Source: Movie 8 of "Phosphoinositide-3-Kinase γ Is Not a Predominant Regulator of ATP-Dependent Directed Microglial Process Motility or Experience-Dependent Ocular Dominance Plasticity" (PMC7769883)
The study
The authors image microglia in mouse cortex, in acute slices and in living animals, and test whether the lipid kinase PI3Kγ acts downstream of the ATP/ADP receptor P2Y12, by comparing its loss with loss of P2Y12.

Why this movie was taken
It is part of the in vivo test. Layer 2/3 microglia carry EGFP (green, Cx3cr1-EGFP/+) and are filmed by two-photon microscopy through a chronic cranial window in anaesthetised mice. A focused laser makes a small injury near the centre of the field; the damaged core is itself autofluorescent, so green there is not necessarily microglia. Frames are probably maximum projections of about 10 µm of tissue. Labels name the genotype: the first frame reads Control and the last PI3Kg KO; the caption also lists P2Y12 KO. The clips seem to play one after another, probably with the clock restarting (order of the middle part not checked). One time point every 2 min, 00:00 to 62:00 (min:s). Scale bar 20 µm.

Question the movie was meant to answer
What do microglia near and farther from a laser injury do over about an hour, and does this differ between genotypes?

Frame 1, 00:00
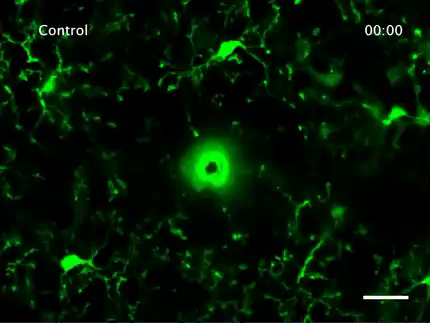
Microglia, the resident immune cells of the cortex, are caught here as a laser wound begins to call them. EGFP driven from the Cx3cr1 locus fills each cell, showing a small soma and thin branched processes; the many isolated fragments are probably branches crossing this thin slab. In uninjured cortex, the soma stays largely put while actin-driven processes extend and retract, surveying nearby neurons and vessels. From other work, damaged cells leak ATP, which is broken down to ADP, and P2Y12, a Gi-coupled receptor, steers the processes up that gradient. PI3Kγ, which Gβγ can activate, is a candidate link between receptor and cytoskeleton; if so, its loss should resemble loss of P2Y12.

In this control mouse the microglia are still ramified, with no visible converging front. The nearest obvious soma lies about 50 µm from the wound and others 70–85 µm away, so reaching it would require long extension or movement of the cell body. Only sparse process pieces lie near the damage, including a thin one ending at its rim, though one frame cannot show whether it is advancing. The ring around the dark centre is most likely autofluorescent damaged tissue rather than gathered microglia, so arrival must be judged from processes crossing the emptier surround.

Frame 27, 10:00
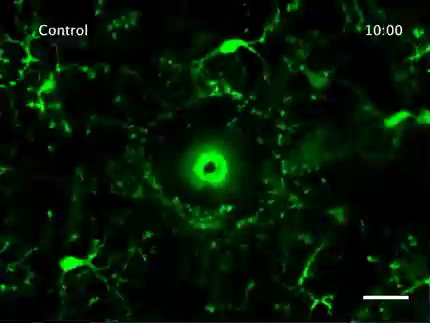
The control microglia have turned from local survey to a coordinated advance, sending process tips toward the wound from every side while their somata stay nearly still. The tips show no clear front at 02:00, gather into a loose arc by 04:00–06:00, and by 10:00 form a broken ring about 25–35 µm from the wound centre. Between 06:00 and 10:00 the leading part of this front moves inward at nearly 2 µm/min, a pace that fits process extension.

Such convergence suggests a diffusing cue, probably ATP/ADP read by P2Y12, with actin assembly driving the tips, though neither is imaged here. The thin process at the wound rim does not lead the advance: with several other fragments near the wound it shifts 2–4 µm outward by 08:00 and fades, while distant somata stay put. That is probably injured tissue swelling around the core, so the tips gain ground against a small outward push.

The outer field thins as the ring forms, so cells probably withdraw or redirect their other processes. The loss is gradual, and video compression exaggerates it at 08:00. The front has not reached the core, supporting its autofluorescent origin.

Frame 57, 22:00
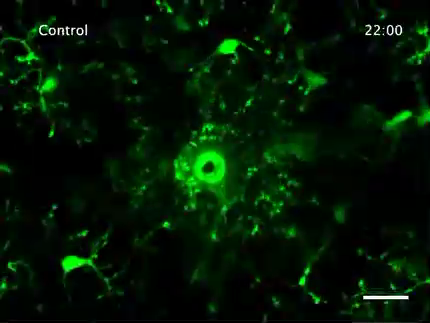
The control microglia now surround the wound, a containment step carried by their processes while their somata stay within a few micrometres of where they were. On the near side the front reaches 11–14 µm from the wound centre by 14:00–16:00, then thickens into clustered, swollen tips against the damaged core. The nearest cell bunches its leading process into a bulky tip at 12:00–14:00, then spreads it into an arc about 18 µm out by 18:00. On the opposite side a thinner line of tips arrives at 14:00–20:00 and stops about 18–20 µm out, with many brighter tips scattered behind it. The enclosure therefore spans most of the circumference but is off-centre: dense and close on one side, sparse and wider on the other.

A faint haze begins to spread between this far-side line and the core from about 18:00, probably thin microglial membrane growing in behind the tips. The stops probably mean that the tips have met damaged tissue or one another, or that the purine gradient has flattened.

The nearest cell's main outward branch separates from its soma between 10:00 and 14:00, consistent with redirecting membrane toward the injury.

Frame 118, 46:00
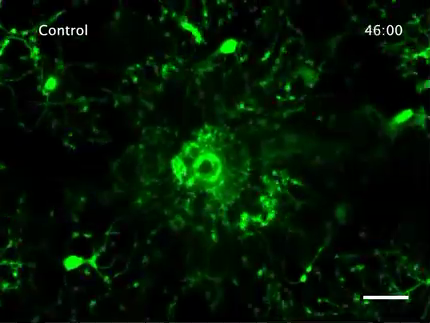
The control microglia hold the line they reached around the wound and consolidate it, with somata still nearly fixed. On the near side, tips stay about 13 µm from the wound centre but condense from separate puncta into a denser cap. By 34:00–38:00 loops a few micrometres wide appear between cap and core; these may be processes wrapping debris or swollen tips, but no uptake is shown.

On the opposite side, the thin line of tips stays at about 18–20 µm while the space between it and the core fills with a faint halo, most of whose rise comes between 18:00 and 30:00. Because the halo appears after the tips arrive and its finely spiked edge sits where they stopped, it is most likely microglial sheets and fine tips rather than damaged tissue, which should glow from the start. The wound is thus enclosed on all sides, though unevenly.

Farther out on that side, the scattered tips merge from about 34:00 into a thick, branched band roughly 28–33 µm out. It forms a second rank behind the thin line, perhaps held back by the processes already in front or by a weakened purine signal. Renewed outer surveillance is not shown: fine branches look sharper near 38:00 only because the video is refreshed.

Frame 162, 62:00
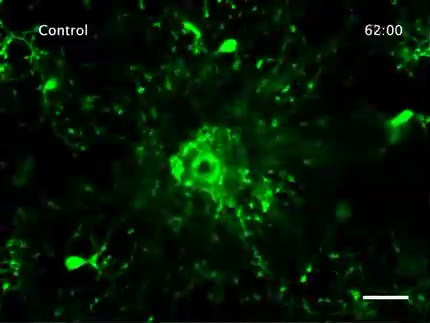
The control microglia of the second rank resume their advance and join the thin rim already around the far side of the wound. The bright band stays about 30 µm from the wound centre until it loosens around 52:00–54:00. From 56:00 its tips scatter inward, and by 60:00–62:00 they dot the former gap at about 17–25 µm, with part of the band still behind. A thin, beaded strand runs outward from them, probably a feeding process. Somata still hardly move.

The spiked edge that stood at 18–20 µm holds until 54:00, then blurs where the new tips reach it. They have probably merged with, or grown over, the thin membrane laid down by earlier tips, so the enclosure thickens on its weak side rather than forming there for the first time. The near-side cap is little changed. Persisting injury signals could drive this late move.

The wound core has also drifted about 3 µm toward the dense cap over the hour while distant somata stayed put. The cap may be pulling on the damaged tissue, though swelling elsewhere would look the same. After an hour, control microglia surround the wound fully but unevenly, using processes rather than cell migration: the baseline for the knockouts.

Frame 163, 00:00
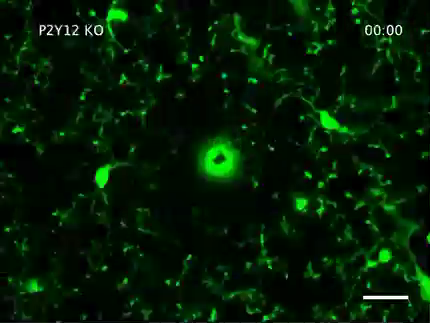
The film restarts in a different mouse, so nothing here continues from the control's 62:00. These microglia lack P2Y12 but still have compact somata and thin branched processes spread through the tissue, so P2Y12 loss has not abolished their resting form. From other work, baseline surveillance is also largely preserved without P2Y12, because branch upkeep depends more on other proteins such as the K⁺ channel THIK-1. What should be missing is the ability to read the ADP gradient.

The bright ring, about 9 µm in radius with a diffuse rim, is most likely fresh autofluorescent damage, as no processes are gathered on it. Only a few fragments lie within about 25 µm. Clear somata on either side sit about 50 µm away, each with a process ending roughly 35–40 µm out, a starting distance similar to the control's. If P2Y12 steers the advance, no tight ring should form by 10:00; a late or partial approach would suggest other injury cues.

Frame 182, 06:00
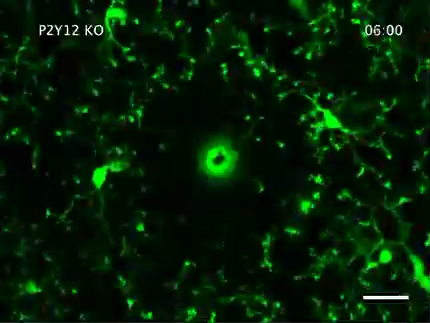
Without P2Y12, the microglia have not begun a directed approach by 06:00: their processes remodel locally, but the empty zone around the wound has not narrowed. The cell flanking the wound on one side keeps its wound-facing process about 40 µm from the centre, where it thickens into a blunt end from 02:00 rather than lengthening. On the other side, the long process still ends 36–39 µm out, while small branch tips cluster beside the soma by 04:00–06:00. Both flanking somata stay put. A distant cell body, cut by the field edge at the start, slides farther into view.

The few pieces nearest the wound form no front; they shift outward together by about 2 µm on all sides. A uniform push that leaves distant somata in place is probably injured tissue swelling, so merely holding position near the wound may take some extension.

The cells can therefore still reshape their branches but gain no ground, as expected if the ADP gradient goes unread. The thickening may be a response to injury through other receptors, or ordinary surveillance. The control's arc was also still loose at 06:00, so 10:00 remains the sharper test.

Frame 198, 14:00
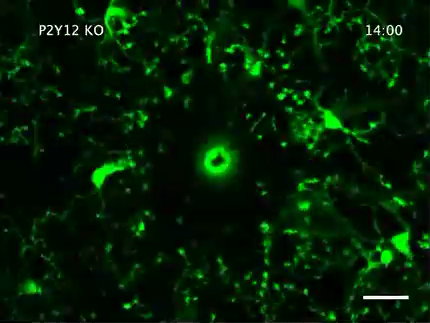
The P2Y12-lacking microglia fail the 10:00 test. Their processes remodel, some on the wound-facing side, but no front enters the empty zone, and by 14:00 most thick endings still lie about 35–40 µm from the wound centre, when control tips had reached 12–14 µm. Fragments nearer the wound are still carried outward, by about 3–5 µm in all since the start, so swelling probably hides a little extension, but far too little to explain the gap.

The response is not zero. One flanking cell's blunt process gains only about 3 µm, while the cell opposite builds a lacy cluster of bulbous tips on its wound-facing side by 12:00, no closer than about 36 µm. This hints at weak directional sensing through other receptors, not yet turned into sustained extension. The cluster grows over several minutes; it merely looks sudden where the video is refreshed at 12:00.

Unlike the control somata, one distant cell body migrates. It glides about 17 µm from 06:00 to 14:00, mostly toward the wound, stretching and becoming two-lobed before it compacts beside a stationary soma. It probably slid along its own process; one cell cannot show whether injury drew it.

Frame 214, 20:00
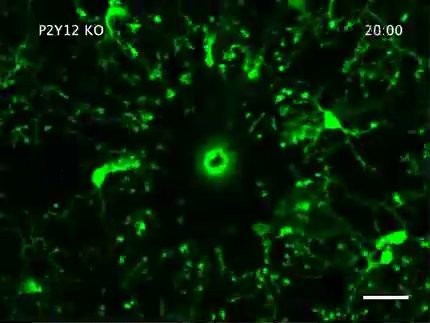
Without P2Y12, the microglia begin a weak, late advance that still falls far short of containment. On one flank, the lacy cluster of bulbous tips resolves into strands fanning from its stationary soma, and its leading edge moves from about 36 to 30–31 µm from the wound centre by 20:00, under 1 µm/min. The blunt process opposite gains only about 2 µm and stays near 34 µm, while a process end below flattens at about 35 µm without advancing. Control tips were already packed at 12–14 µm on their near side and lined the far side at 18–20 µm.

The strands show some sustained, wound-directed extension, so branching is now partly converted into progress. Other injury cues or receptors probably give this residual guidance; other work finds a reduced laser response in P2Y12-null mice and a delayed one when a P2Y12 inhibitor is given (PMC4786684).

Of the two adjacent distant somata, the angular one is the cell that slid inward earlier. It elongates from 18:00 and extends a blunt lobe partly toward the wound; the round one stays put. This could begin another displacement, but need not be injury-driven.

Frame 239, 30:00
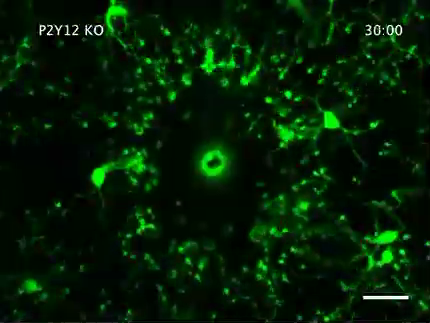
Without P2Y12, the microglia now assemble a loose, delayed convergence, led by the cell that had been hesitating. Its blunt process, which ended about 33 µm from the wound centre at 20:00, frays into small bulbous tips from about 24:00 and reaches roughly 25–26 µm by 30:00. Its stalk thins as they spread, suggesting that the cell redistributes membrane and cytoplasm into new, probably actin-driven branches.

The opposite cell makes no further net gain: its strands condense into a bright mass near 30–32 µm. Other endings around the wound edge inward by only a few micrometres, so a broken arc borders an inner zone that stays nearly empty. This resembles the control's ring at 10:00, without the close wrapping already present there by 22:00.

Advance from several sides strengthens the case for residual guidance through other injury cues, though slow and uncoordinated. The angular distant soma, after its earlier slide, shortens and creeps about 3 µm toward the wound while its round neighbour stays put: the same migrating cell in a slow phase.

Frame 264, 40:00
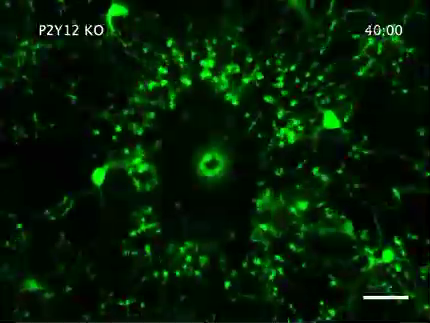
Without P2Y12, the migrating distant microglia makes a second run with its whole cell body, while the process front around the wound tightens only slightly. The angular soma rounds up at 32:00–34:00, elongates toward the wound at 36:00 and is compact again by 38:00, having moved about 17 µm over the interval, to roughly 66 µm from the wound centre by 40:00. Most of this comes at 34:00–38:00, at about 3 µm/min, consistent with a soma drawn along a leading process; its round neighbour stays put. Since 06:00 the cell has come nearly 40 µm closer to the wound. In the paper's uninjured P2Y12-null film, eight tracked somata shift less than 1 µm in 30 min. The soma dims, probably leaving the imaged slab, and one cell cannot prove attraction to injury.

The gain at the front is mainly above the wound, where branches break into bulbous tips and the leaders move from about 35 to 29 µm. Both flanking cells stall near 25 and 30 µm, one forming a loop, the other losing its outward branches by 34:00 without extending farther. Residual guidance thus seems to polarise cells without driving tips across the still-empty inner zone.

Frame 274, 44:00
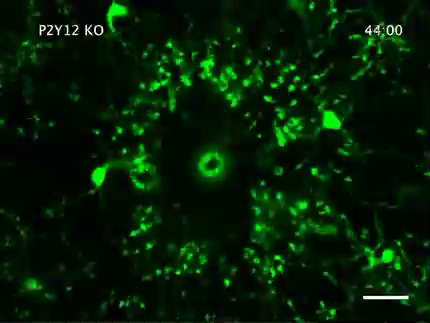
The P2Y12-lacking microglia still reshape processes more than they advance them. In the flanking cell nearer the migrating soma, the clustered tips at about 35–37 µm give rise by 44:00 to a thick, elongated ending at roughly 32 µm, lying more along the front than toward the wound. Its soma stays put, so the cell has probably shifted membrane and cytoplasm into its leading branches without extending much beyond their earlier reach. Below this cell, a hazy patch resolves into separate bulbous tips and gains perhaps 2–3 µm, to about 23 µm, although a small focal shift could sharpen it.

The opposite loop and the tips above the wound hold at about 25 and 30 µm, leaving the inner zone empty. The migrating soma disappears from its 66 µm position by 42:00, as the streak on its wound-facing side briefly brightens. It may have slid farther along its leading process, but it was already dimming and could simply have left the slab.

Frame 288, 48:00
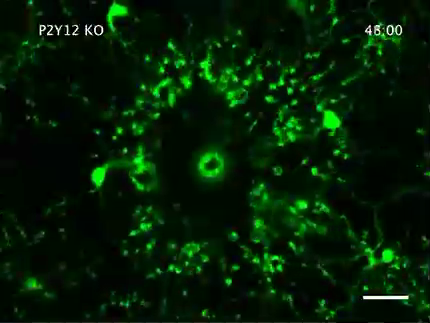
The P2Y12-lacking microglia keep rebuilding their process endings without carrying them inward. In the flanking cell near the vanished soma, the thick, elongated ending from 44:00 breaks into a cluster of small bulbous tips by 46:00 and stays that way, its leading edge still about 32 µm from the wound centre. Its soma does not move. My 44:00 reading of membrane shifting into leading branches therefore describes, at most, a brief swelling, and a branch tilting through the slab could look similar.

Elsewhere, a tip above the wound opens into a small loop by 48:00, perhaps a cup or a curled process, while the opposite cell's loop holds near 25 µm. Below, an isolated bulbous tip appears at 46:00 and persists about 33 µm out, a few micrometres ahead of its neighbours; it may have entered from another depth.

The wound-side streak shortens and breaks up with no soma re-emerging, so continued migration remains unproven. Active remodelling around a still-empty inner zone suggests that guidance or persistence of extension, rather than motility itself, is limiting.

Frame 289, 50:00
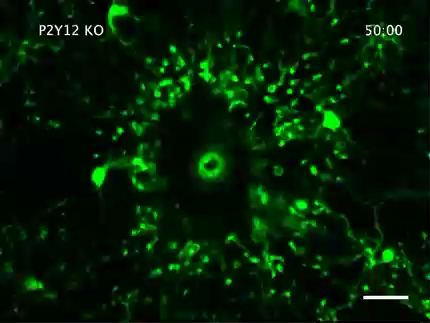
Without P2Y12, the microglia keep reshaping the edge of the loose ring, and the inner zone is still essentially unfilled at 50:00. The isolated tip below the wound stays about 33 µm from the centre and now shows a beaded strand running outward. It is therefore probably the end of a process, making my suggestion that it simply entered from another depth less likely.

Above the wound, the small loop now looks like an arch, its nearest end about 26 µm out, a gain of only 2–3 µm. This argues against a stable cup and fits a transient curl of membrane. The flanking cells hold near 25 and 32 µm, with stationary somata. One faint wisp appears about 22 µm out, too weak to call an advance.

The video is refreshed at this time point, which also makes distant shafts look more continuous, so the strand and wisp may have been present earlier and only now become visible. Shape change without net extension still points to weak guidance or persistence.

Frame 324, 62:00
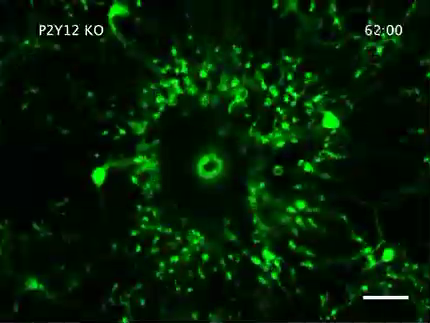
Without P2Y12, the microglia make one more late, local advance, led by the flanking cell whose clustered tips had stalled. Its leading edge stays near 32 µm from the wound centre until about 54:00. Small tips appear near 27 µm by 56:00–58:00, and by 62:00 a beaded chain reaches roughly 24–26 µm while its soma stays put. The faint wisp I discounted at 50:00 persists along this path, so it may have been a thin leading process that thicker branches later followed.

Elsewhere, tips below gain at least 5 µm, to about 31 µm or less, but the flanking cell opposite breaks its loop into fine tips near 24 µm without extending. The wound core has itself drifted about 5 µm toward that cell since the start, so changes of a micrometre or two on its side need not be growth. Endings look more punctate from 58:00 mainly through video compression.

After an hour these cells enclose the wound in a loose ring, mostly 20–33 µm out, with an empty space inside, whereas control tips had closed in to 11–20 µm by about 20:00. P2Y12 loss thus delays and weakens the approach while sparing process motility and some residual guidance, the pattern against which to judge PI3Kγ loss.

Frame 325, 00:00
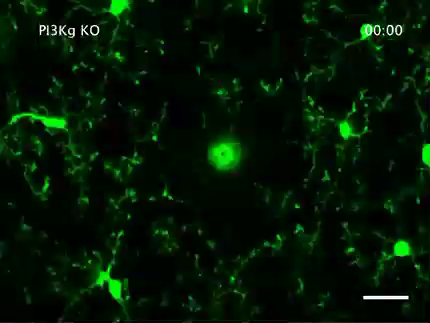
The film restarts in a third mouse, whose microglia lack PI3Kγ but should still carry P2Y12, so the question shifts from detecting ADP to passing that signal to the cytoskeleton. These cells keep compact somata and thin branched processes, so loss of the kinase has not abolished their ramified form. One cell is elongated, its thick process pointing away from the wound, and two bodies lie touching, perhaps recent daughters or a chance pairing.

No front has formed: a faint strand lies about 18 µm from the wound centre, and most other nearby pieces about 28–37 µm. The nearest clear soma is about 54 µm away, the others mostly beyond 75 µm, so sparse neighbours alone could slow arrival. The wound is a nearly filled disc, probably autofluorescent damage, and its severity may differ between mice.

If PI3Kγ carries most of P2Y12's signal, the approach should be weak and late; a tight ring by 10–15 min would argue for other Gi-dependent routes.

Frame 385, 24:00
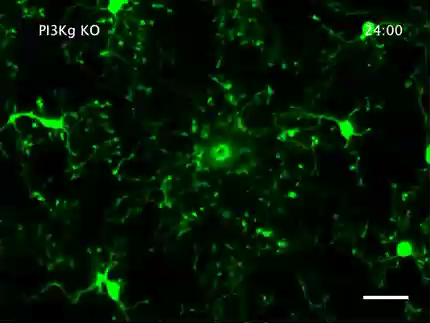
Without PI3Kγ, the microglia mount a directed, multi-sided advance much closer to the control's than to the slow P2Y12-lacking response. No front enters the emptier surround by 04:00; pieces near the wound instead shift about 2 µm outward, as in the other mice, probably with swelling tissue. By 12:00 tips form a loose ring mostly 22–28 µm from the wound centre. One flank then advances to roughly 11 µm by 20:00, and by 24:00 tips also lie 11–16 µm out on several other sides. The front moves at about 1.5 µm/min against nearly 2 in the control, and its tips trail the control's by roughly 5–8 min, which sparse neighbours or a different wound could explain, as could the missing kinase.

My test of a tight ring by 10–15 min is missed, yet the approach is neither weak nor very late. P2Y12 probably still steers actin through other Gi-linked effectors or PI3K isoforms.

The nearest cell polarises a long process toward the wound, but its thick endings reach only about 30 µm; somata stay put. Puncta look fewer and thicker at 24:00 partly because the video is refreshed. The core shrinks before tips reach it, supporting its autofluorescent origin.

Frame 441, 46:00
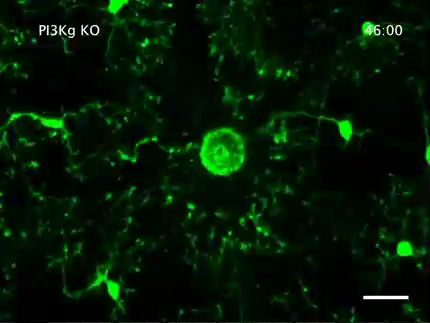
Without PI3Kγ, the microglia finish enclosing the wound, merging separate process tips into a closed capsule. At 26:00 the tips are densest on one flank about 11 µm from the centre, with a fainter arc already passing around much of the core. By 28:00–30:00 they form a nearly complete ring, and by 34:00 a continuous one about 10 µm in radius, brightest where the first tips arrived. It then holds that radius while its rim evens out. The tips have probably flattened into overlapping sheets around the core, with the haze inside being sheet above or below it, though some autofluorescence may remain.

This capsule is rounder and tighter than the control's lopsided enclosure of 11–20 µm, but the control's tips had stopped around most of their wound by about 20:00, so closure here is also later. That argues against PI3Kγ being essential for P2Y12-guided containment while leaving room for a slowing; one wound per genotype cannot settle it.

Somata stay put. The surround looks emptier as the capsule closes, at least partly through compression, and by 46:00 a beaded strand crosses it, probably a feeding process. The nearest cell trims its side branches, yet its wound-facing endings stall near 27 µm, perhaps because the sealed core releases less purine.

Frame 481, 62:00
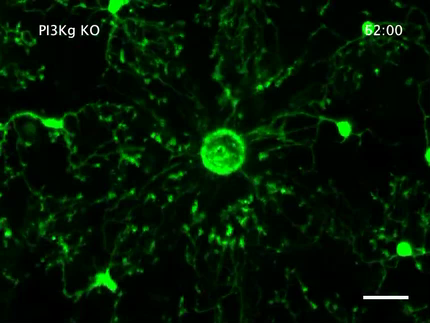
Without PI3Kγ, the microglia maintain the finished capsule while more of their processes link to it. The capsule holds at about 10 µm in radius, so containment is stable. The nearest cell, which I described as stalled near 27 µm, extends thin strands toward the rim from about 50:00, and by 62:00 several fan from its still soma to the capsule. The beaded strand on the opposite side breaks up by 50:00–54:00, probably a process that thinned or withdrew.

Below the capsule, a second rank of tips swells but stays roughly 25–37 µm out, perhaps because the sealed core now releases too little purine; the control also kept a second rank at about 30 µm. Much farther away, a paired body compacts into one, shifting about 5 µm but hardly toward the wound; it was probably one cell with a swollen branch base.

The final frame is less compressed, so its many radial shafts need not be new. They show that numerous cells feed processes toward the wound. In this mouse, P2Y12-type guidance survives PI3Kγ loss: a dense capsule, not the P2Y12 knockout's loose ring.

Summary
Microglia contain a focal laser injury by sending processes to it, while their cell bodies mostly stay put. From other work, damaged cells release ATP; P2Y12 reads the ADP formed from it and guides actin-driven extension. Neither signal nor actin is imaged here. In all three mice, process fragments near the wound first shift 2–5 µm outward, probably with swelling tissue.

In the control, tips formed a broken ring 25–35 µm from the wound by 10:00, packed to 11–14 µm on one side by 14:00–16:00 and lined the other at 18–20 µm by about 20:00. A faint, probably microglial halo then filled the gap to the core. A second rank waited near 30 µm and moved in at 56:00–62:00.

Without P2Y12, processes remodelled but gained almost no ground by 14:00. A loose arc formed by 30:00 and a ring mostly 20–33 µm out by 62:00, with the inner zone still largely empty.

Without PI3Kγ, tips formed a loose ring by 12:00, reached about 11 µm on one flank by 20:00, and closed a capsule of about 10 µm radius by 34:00. It held to 62:00 as the nearest cell linked strands to it.

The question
The movie answers partly. Nearby microglia polarise processes toward the wound, and the genotypes differ: P2Y12 loss delays and weakens the approach (near-empty surround at 14:00, loose ring at 62:00), whereas PI3Kγ loss leaves it close to control. PI3Kγ therefore looks dispensable for this P2Y12-type guidance. Its tips did advance somewhat more slowly (about 1.5 against nearly 2 µm/min) and arrived 5–8 min later on the leading side, so a modest slowing is possible but cannot be told from differences in wound or cell spacing.

Farther cells are answered less well. Most somata stay in place. In the control, outer fine branches thin gradually over the hour, also in a cleaner copy of the same recording, but compression exaggerates the loss and bleaching was not excluded. Each genotype has one clip, so small differences and the PI3Kγ capsule's roundness carry little weight.

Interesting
1. Without P2Y12, endings still converge but mostly halt 20–33 µm out. Another cue may polarise cells without sustaining extension. The stall is clear, its cause a guess. The wound core also drifts about 5 µm, so gains of a micrometre or two mean little. Test: block other purine receptors, or apply local ADP and ATP to P2Y12-null cells, and track tips.

2. Also without P2Y12, one distant cell body migrated in two runs (about 17 µm at 06:00–14:00 and again at 30:00–38:00), ending nearly 40 µm closer to the wound. Somata in the paper's uninjured P2Y12-null film moved less than 1 µm in 30 min. Soma movement may not need P2Y12. The movement is convincing, its link to injury weak with one cell, and its identity rests on the reporter alone. Test: compare soma displacement in deeper stacks of injured and uninjured cortex across mice.

3. The control's halo appears only after tips stop at its edge, and the PI3Kγ-null capsule closes from separate tips into a smooth rim. In both, tips may spread into thin sheets over the damage. I am moderately confident of the sheets; why the control stops at two distances is open. Test: dual-colour membrane labelling or electron microscopy, with an independent tissue-damage marker and matched wounds.

